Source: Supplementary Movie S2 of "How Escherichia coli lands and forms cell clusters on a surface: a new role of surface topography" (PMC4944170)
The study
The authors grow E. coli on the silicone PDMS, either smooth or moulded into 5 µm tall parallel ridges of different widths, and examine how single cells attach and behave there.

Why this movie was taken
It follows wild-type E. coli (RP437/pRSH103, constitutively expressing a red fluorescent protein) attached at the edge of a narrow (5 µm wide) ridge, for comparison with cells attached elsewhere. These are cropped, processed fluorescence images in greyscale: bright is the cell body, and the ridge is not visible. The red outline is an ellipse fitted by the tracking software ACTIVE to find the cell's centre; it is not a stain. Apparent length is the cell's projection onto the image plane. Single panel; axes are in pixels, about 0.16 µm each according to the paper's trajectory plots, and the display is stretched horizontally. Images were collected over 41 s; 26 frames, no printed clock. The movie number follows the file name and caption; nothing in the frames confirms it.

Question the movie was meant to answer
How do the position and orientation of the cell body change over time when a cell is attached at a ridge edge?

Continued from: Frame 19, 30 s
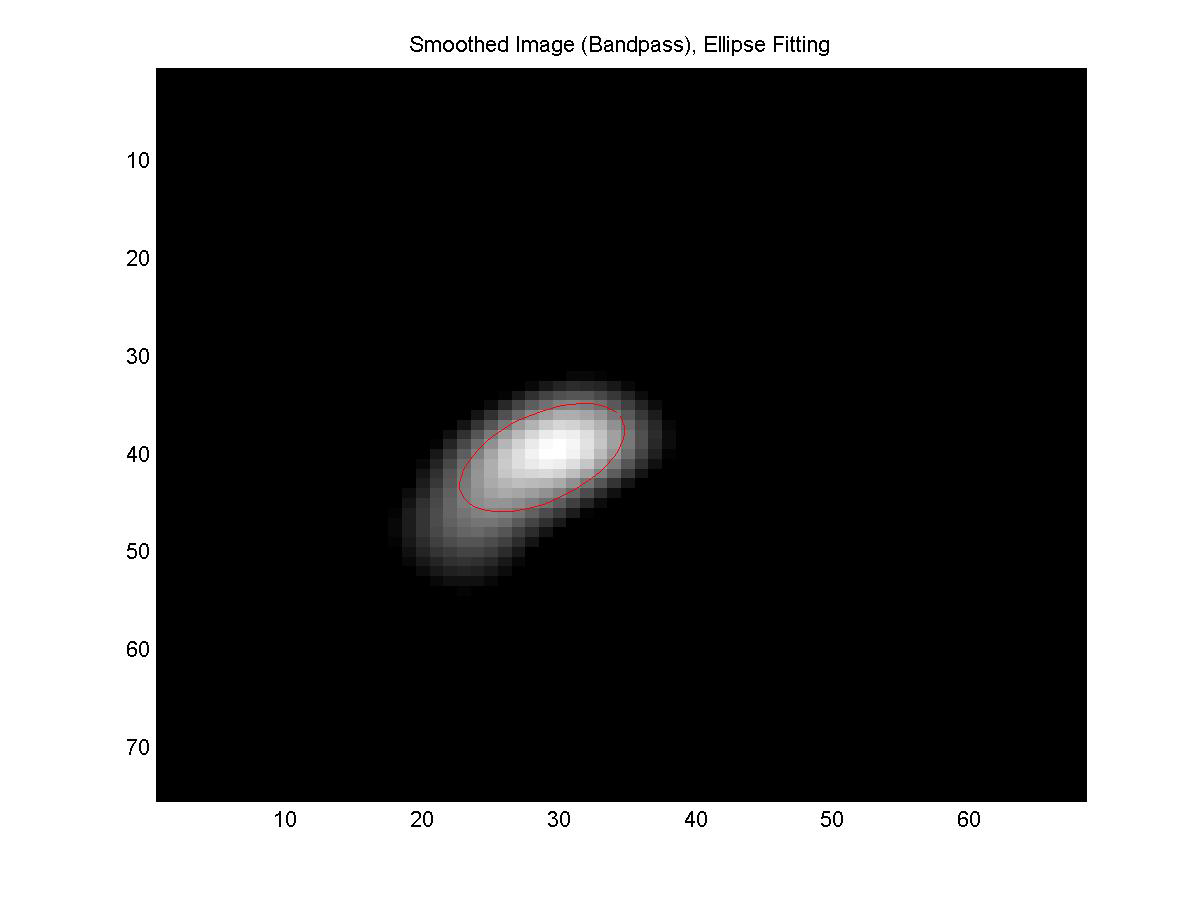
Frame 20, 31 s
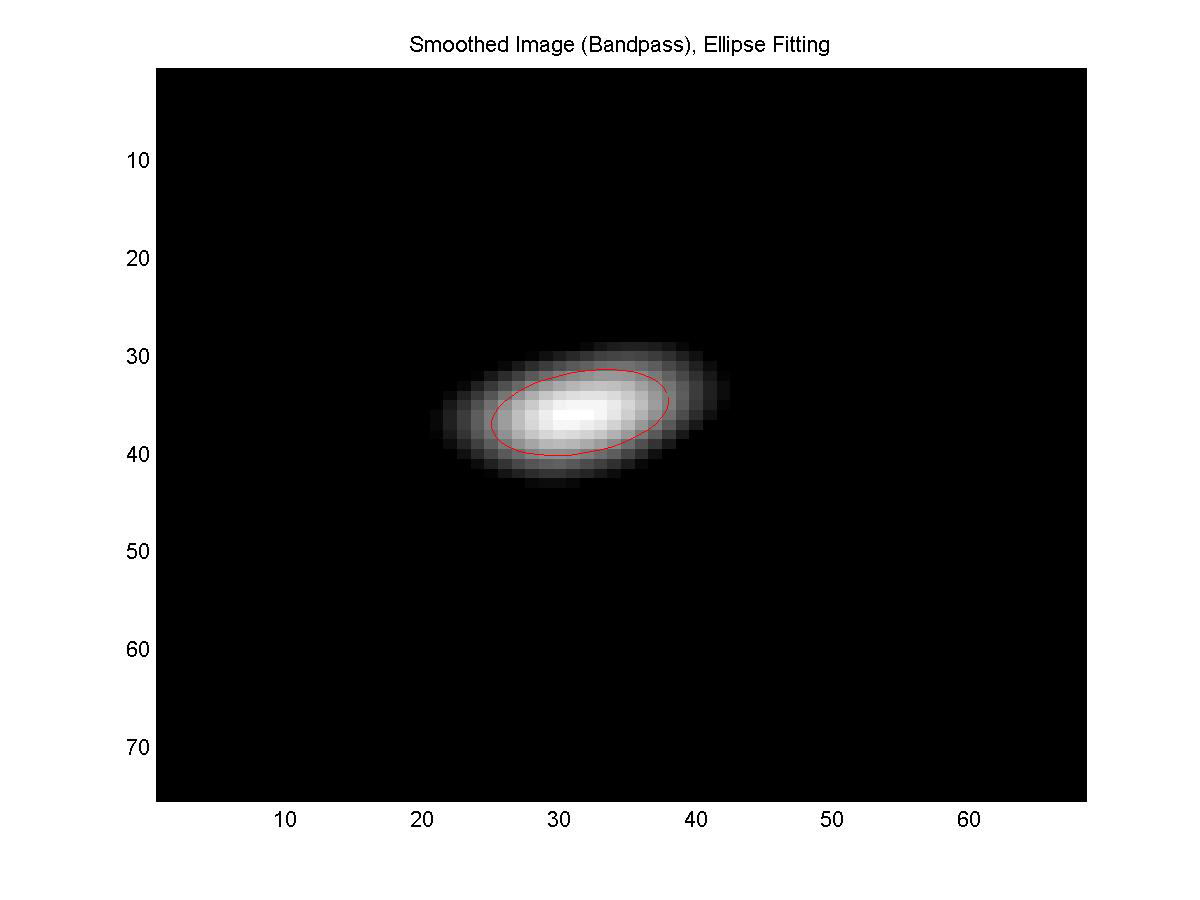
The cell keeps tipping and stands steeply again, while the end that moved little in the last two samples still stays close. The dim tail is gone, and the fitted projection is down to about 2.1 µm, as short as at 2, 18 and 25 s. That puts the long axis probably within about 15–20° of vertical.

The formerly brighter end shifts about 0.7 µm and the dimmer end nearly 2 µm, while the axis turns roughly 20–25°. The brighter end moves more than at 30 s but little more than the 0.6 µm it moved at 28 s, so I cannot tell whether the local hinge held or gave way. A contact that slips slightly, or a tether that flexes, would fit.

The fluorescence now peaks near mid-cell and fades toward both poles, as expected if the tilted rod crosses the focal plane near its middle, with one pole above and the other below, although any short projection would tend to look this way.

Flagellar torque remains a plausible driver, but the evidence for it is weaker here: at this tilt, the change is probably only about 10–30° in three dimensions, so flow or thermal motion on a loose tether could contribute.

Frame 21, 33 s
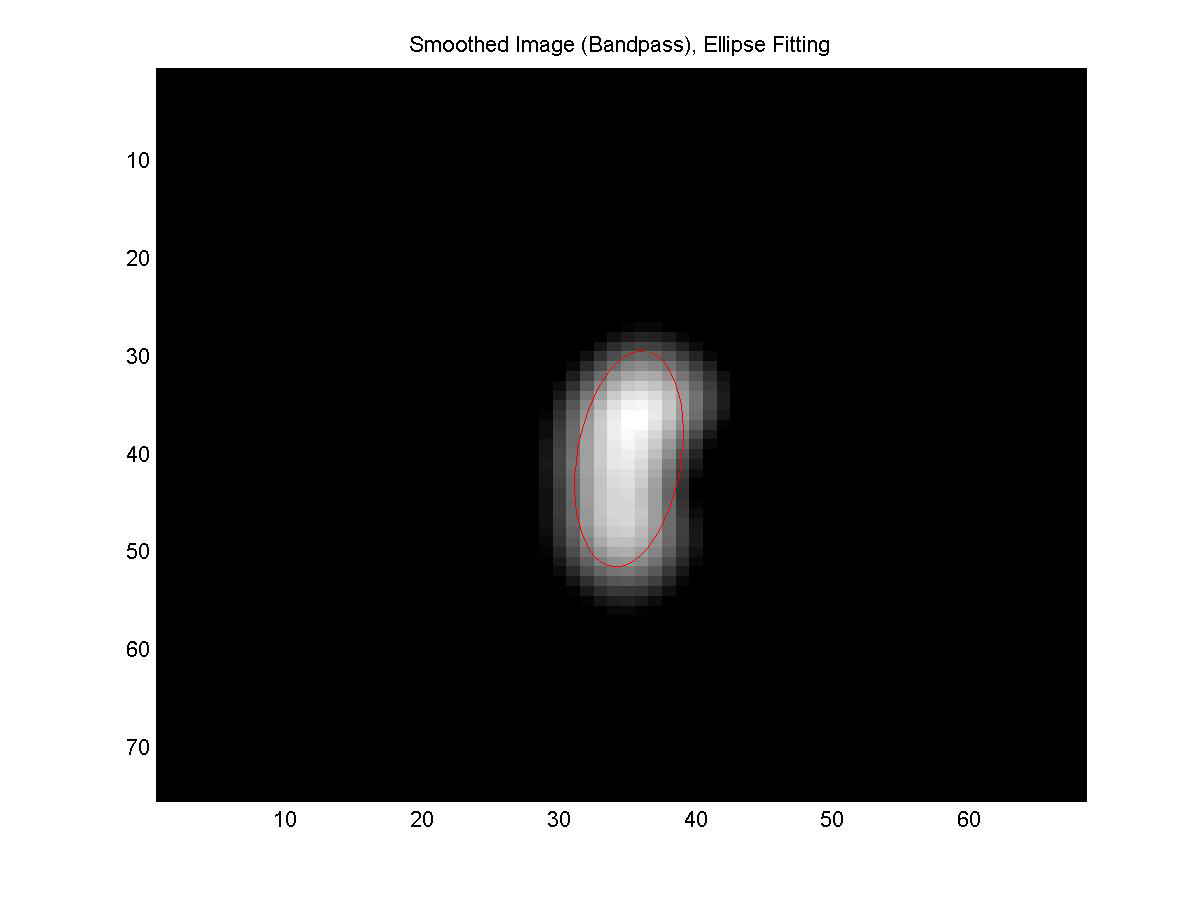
The cell tips down again and swings round, again mostly about one end. Its projection lengthens from roughly 2.1 to 3.5 µm, leaving the body tilted perhaps 35–45° from the image plane, while its axis turns by about 65–70°. If the poles followed the shorter path, one moved only about 0.7 µm and the other nearly 3 µm, with the centre shifting about 1 µm. The less mobile end moved about as far as it had by 31 s, so a loose hinge near that pole, through a flexible tether or a contact that slips a little, fits both steps. It may also be coincidence in samples this sparse.

Fluorescence now peaks nearer the less mobile end, which probably lies closer to focus. The dim lobe on that end overlaps the pole's earlier position, so it probably reflects movement during exposure, or an out-of-focus tip, rather than bending of the stiff rod.

Even allowing for tilt, the turn is probably at least 40° in three dimensions, well above my thermal estimate for a hinged rod. This again favours flagellar torque, though flow remains possible.

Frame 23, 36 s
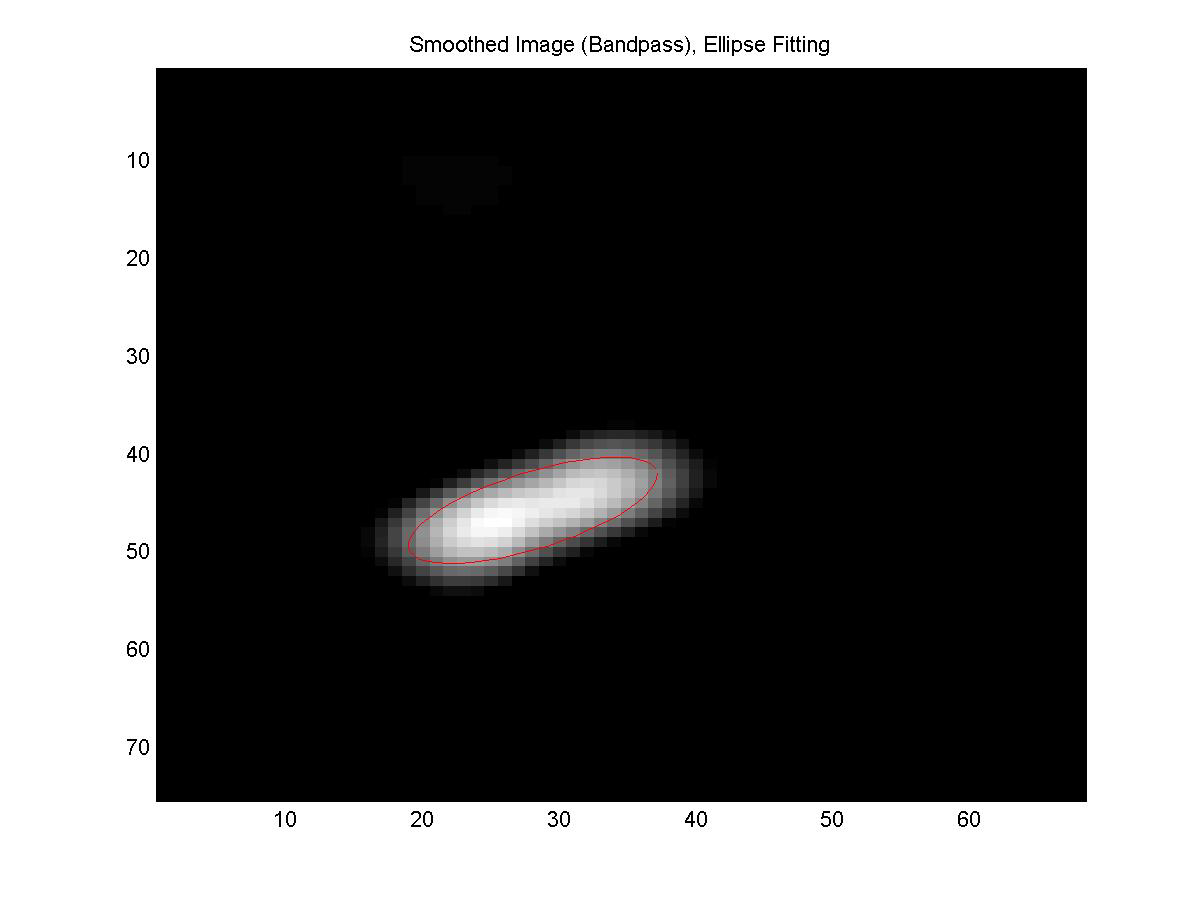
The cell rears almost on end once more, but only briefly, then topples onto a new side. By 34 s its projection shrinks from about 3.5 to 1.9 µm, putting the body probably within 15° of vertical. This adds to the steep postures at 2, 15–18, 23–25 and 31 s. By 36 s it has lengthened to about 3.2 µm, leaving the cell tilted roughly 45–55° from the image plane.

The two movements pivot differently. While rearing, the centre shifts only about 0.2 µm, whereas a pivot at either pole would move it about 0.8 µm. A hinge near one pole, as suggested at 33 s, therefore did not hold: the contact slipped, or the cell tipped about mid-body, perhaps with one half over the groove. While falling, the centre moves about 1.3 µm, but one pole may stay within about 0.2 µm, so a hinge near that pole fits again.

A contact that alternately grips and yields is one reading; a loose tether sampled too sparsely could look the same. Flagellar torque probably helps, but on a loose tether thermal motion or flow could contribute to swings this size.

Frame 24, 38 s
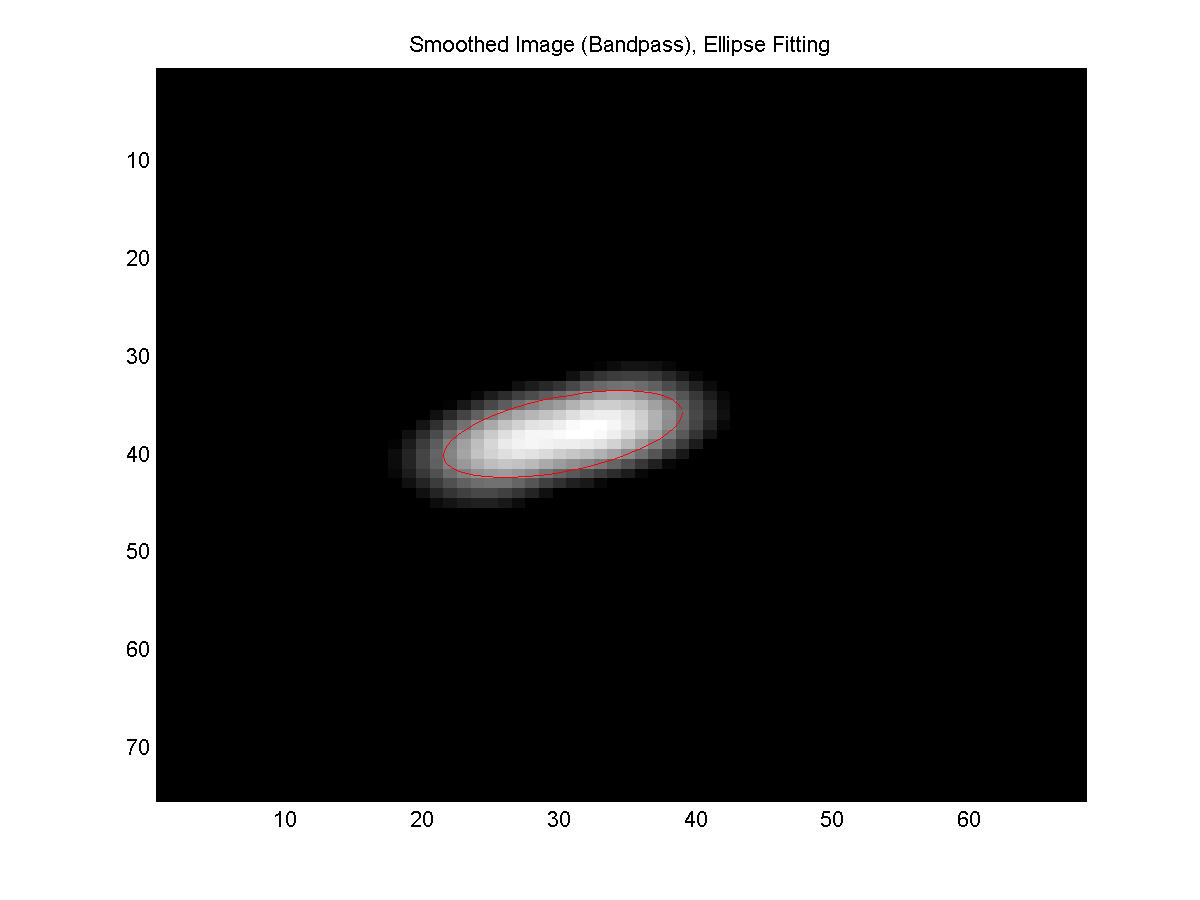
The cell's body shifts about 1.3 µm obliquely, while barely turning or changing tilt. The shift is about 1 µm sideways and 0.8 µm lengthwise, and the axis rotates only about 10°. Its projection goes from roughly 3.2 to 2.9 µm, so it stays tilted about 45–60° and does not finish falling flat.

If the poles kept their sides, one moved about 1 µm and the other about 1.5 µm. Neither stayed put, so the hinge suggested at 36 s did not last, as expected if the contact slips or the tether flexes. A near half-turn about a point close to the side wall is also possible.

The fluorescence peak moves from near one pole to just past mid-cell. That may mean the body changed height relative to focus without tilting much, though exchanged poles or a reversed tilt would also fit.

A shift with so little turning gives little specific support for flagellar torque. Thermal motion on a loose tether could produce a step this size, and flow could add to it, although motors may still contribute.

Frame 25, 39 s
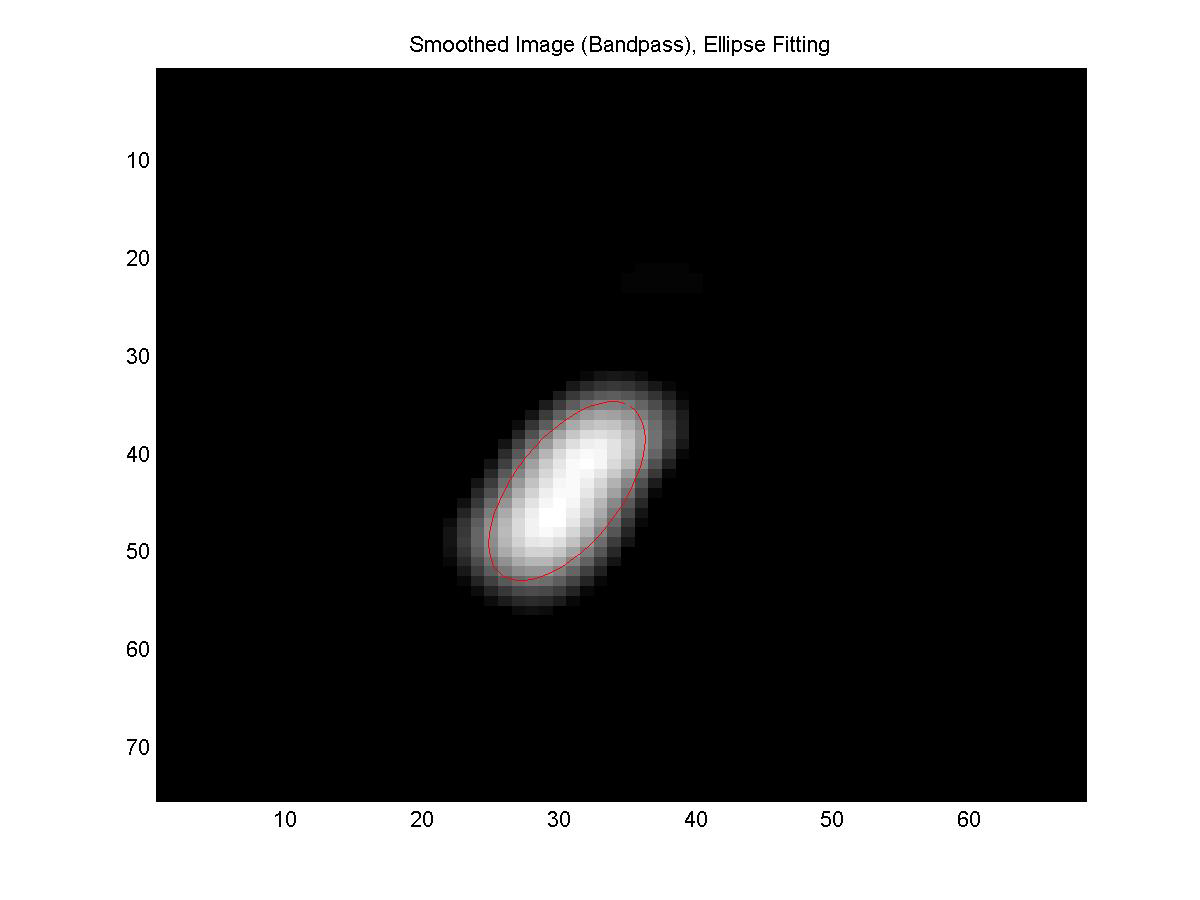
The cell swings again, mostly about one end, so its contact, which yielded at 38 s, may grip once more. Its long axis turns by nearly 50°; if the poles kept their sides, one moved only about 0.7 µm while the other swept about 2 µm. That places the pivot beside the less mobile pole, near the side wall. A turn of about 130° the other way, around a point some 0.5 µm off mid-cell, would fit too, and a loose tether could bring one end back nearby by chance.

The projection lengthens only from about 2.9 to 3.1 µm, so the body is probably still tilted by 45–55°. Fluorescence peaks around mid-cell and fades toward both poles, as expected if the tilted rod crosses the focal plane near its middle.

Allowing for tilt, the shorter turn is about 25–35° in three dimensions. That exceeds my thermal estimate for a firmly hinged rod, so flagellar torque is the likelier driver if the hinge held, but flow or thermal motion on a loose tether remains possible.

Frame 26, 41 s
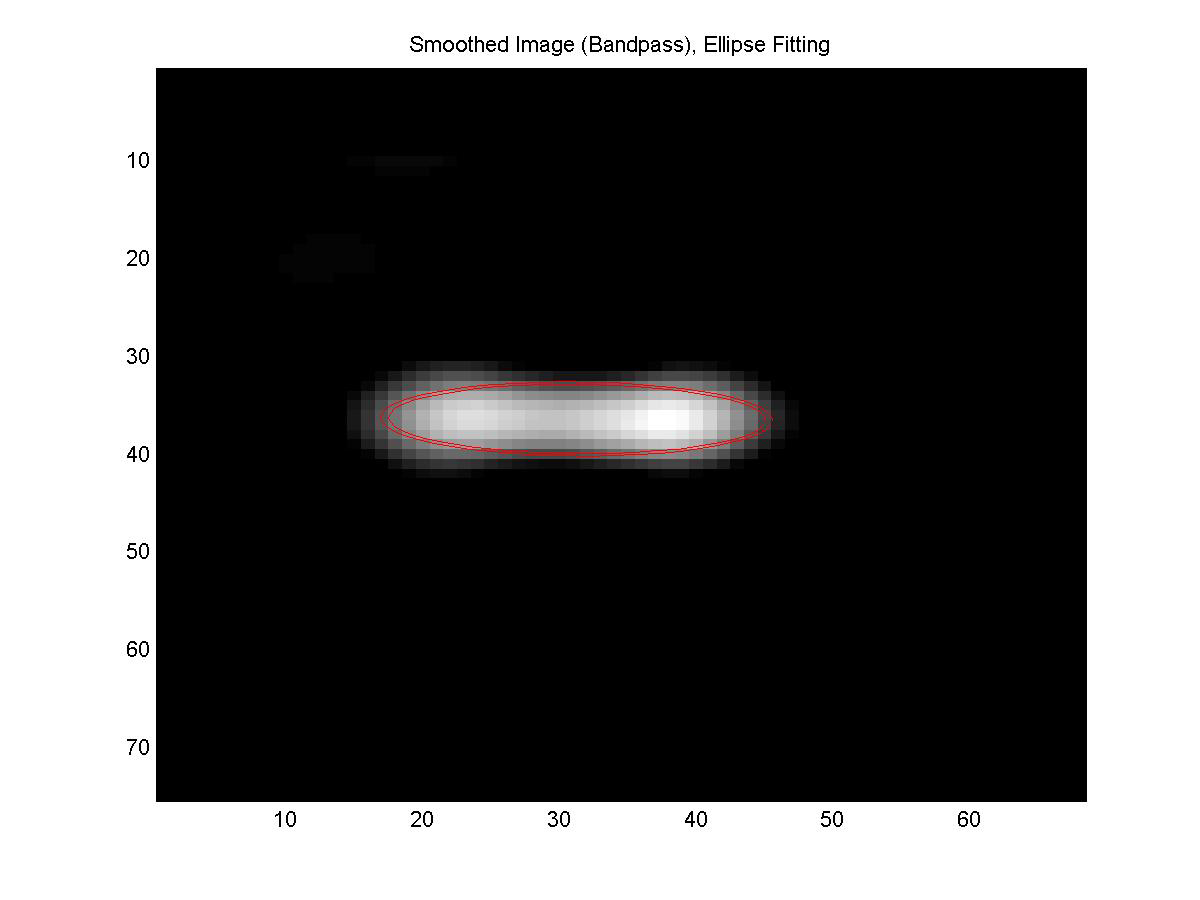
The cell drops flat while turning through a large angle, ending the movie still mobile near the edge. Its projection lengthens from about 20 to 28 pixels, matching its earlier flat length, and its axis turns by at least 60°, or about 70° in three dimensions. The centre shifts about 1.2 µm. Whichever way the poles are paired, no point on the body stays within roughly 0.9 µm of its earlier position, so the hinge suggested at 39 s did not hold. The contact probably slipped or its tether flexed.

By my estimate, so large a turn exceeds typical thermal rotation even for an untethered rod this size, which favours flagellar torque, though flow remains possible.

The dim middle and a slight mid-cell narrowing return now the cell lies flat. I was too quick to discount a predivisional cell at 21 s, since foreshortening could have hidden them, but filtering or nucleoids remain possible.

Across 41 s, the cell repeatedly rears, falls and reorients, as expected for an attachment that restrains it without pinning the body.

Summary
A single RP437 *E. coli* stayed near its attachment site while its body repeatedly turned, tipped and shifted. From other work, motor torque can swing such a cell when a flagellum or another appendage sticks to a surface. Here neither flagella, contact nor ridge is visible, so that mechanism is inferred.

After tipping steeply at 2 s, the cell lay fairly flat from 5 to 13 s, turning in plane and making its largest shift, about 2.3 µm, by 13 s. It reared almost upright at 15–18 s, fell at 20 s, reared again at 23–25 s and more briefly at 31 and 34 s, and ended flat at 41 s. These reversals fit a rod about 4.5 µm long changing tilt, not changing length. One end moved little at 28–30 s, as if hinged, but no fixed pivot explains 13, 25 or 41 s. The attachment probably slipped, flexed or was remade. Torque is the likeliest driver of the larger swings; flow and thermal motion remain possible contributors.

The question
Partly. Position and orientation both changed repeatedly and irregularly. The centre ranged over at least 5 µm (compare 11 and 21 s), yet finished only about 1 µm from its start. The in-plane axis swung by up to about 65° between samples (31–36 and 41 s), but lay within one 75° sector in 24 of 26 samples. The body alternated between flat (5–13 and 41 s) and steep or nearly upright (2, 15–18, 23–25, 31 and 34 s). The attachment therefore restrained the cell without fixing its orientation.

In the companion Movie S1, a cell tethered on top of a 20 µm wide ridge behaves differently. Its axis keeps pointing at a pivot near one end, and over equal stretches its centre stays about 1.1–1.5 µm from that pivot, varying by only 0.1–0.25 µm. Its projected length varies by about 12%, against 29% here. In the edge movie, the best single pivot leaves the centre's distance varying by 0.8 µm. This supports irregular motion at the edge, but it is one cell against one.

Samples about 1.6 s apart cannot give rotation direction, speed or full turns, and similar poles can be confused. Tilt is inferred from projection. With no visible ridge and one comparison cell, the movies cannot show that the edge caused the mobility. The narrow range of axes might reflect rocking, but the Movie S1 cell was sometimes as narrowly spread over equal stretches.

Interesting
1. The attachment may alternate between gripping and yielding: one end moves little per sample from 26 to 33 s, then neither end stays put at 34 and 38 s. This could reflect a flexible filament pulling taut, or adhesins detaching and rebinding. However, putting the later samples in random order often gives one equally still end, so confidence is low for the alternation and its cause. High-speed imaging with labelled flagella, plus fimbrial, filament-less and paralysed-motor mutants, would separate these.

2. The cell wandered several micrometres yet returned close to its start. Its body covers one common spot in every sample from 0 to 10 s and from 25 to 41 s, but leaves it at 11 s and from 15 to 23 s. A long tether or a remade contact could explain this, though chance could too. Confidence is low to moderate. Longer tracks, flow off and on, and flagellar shearing would test this.

3. A dim middle appears when the cell lies flat (5–8 s) and returns with slight narrowing at 41 s. It may be preparing to divide, but nucleoids or filtering could explain it: similar filtering dims the middle of even a uniform model rod by about 10–25%, enough for most of the dip though probably not all of the narrowing. Confidence is low. Unfiltered images with membrane, DNA and FtsZ labels, followed through division, would decide.

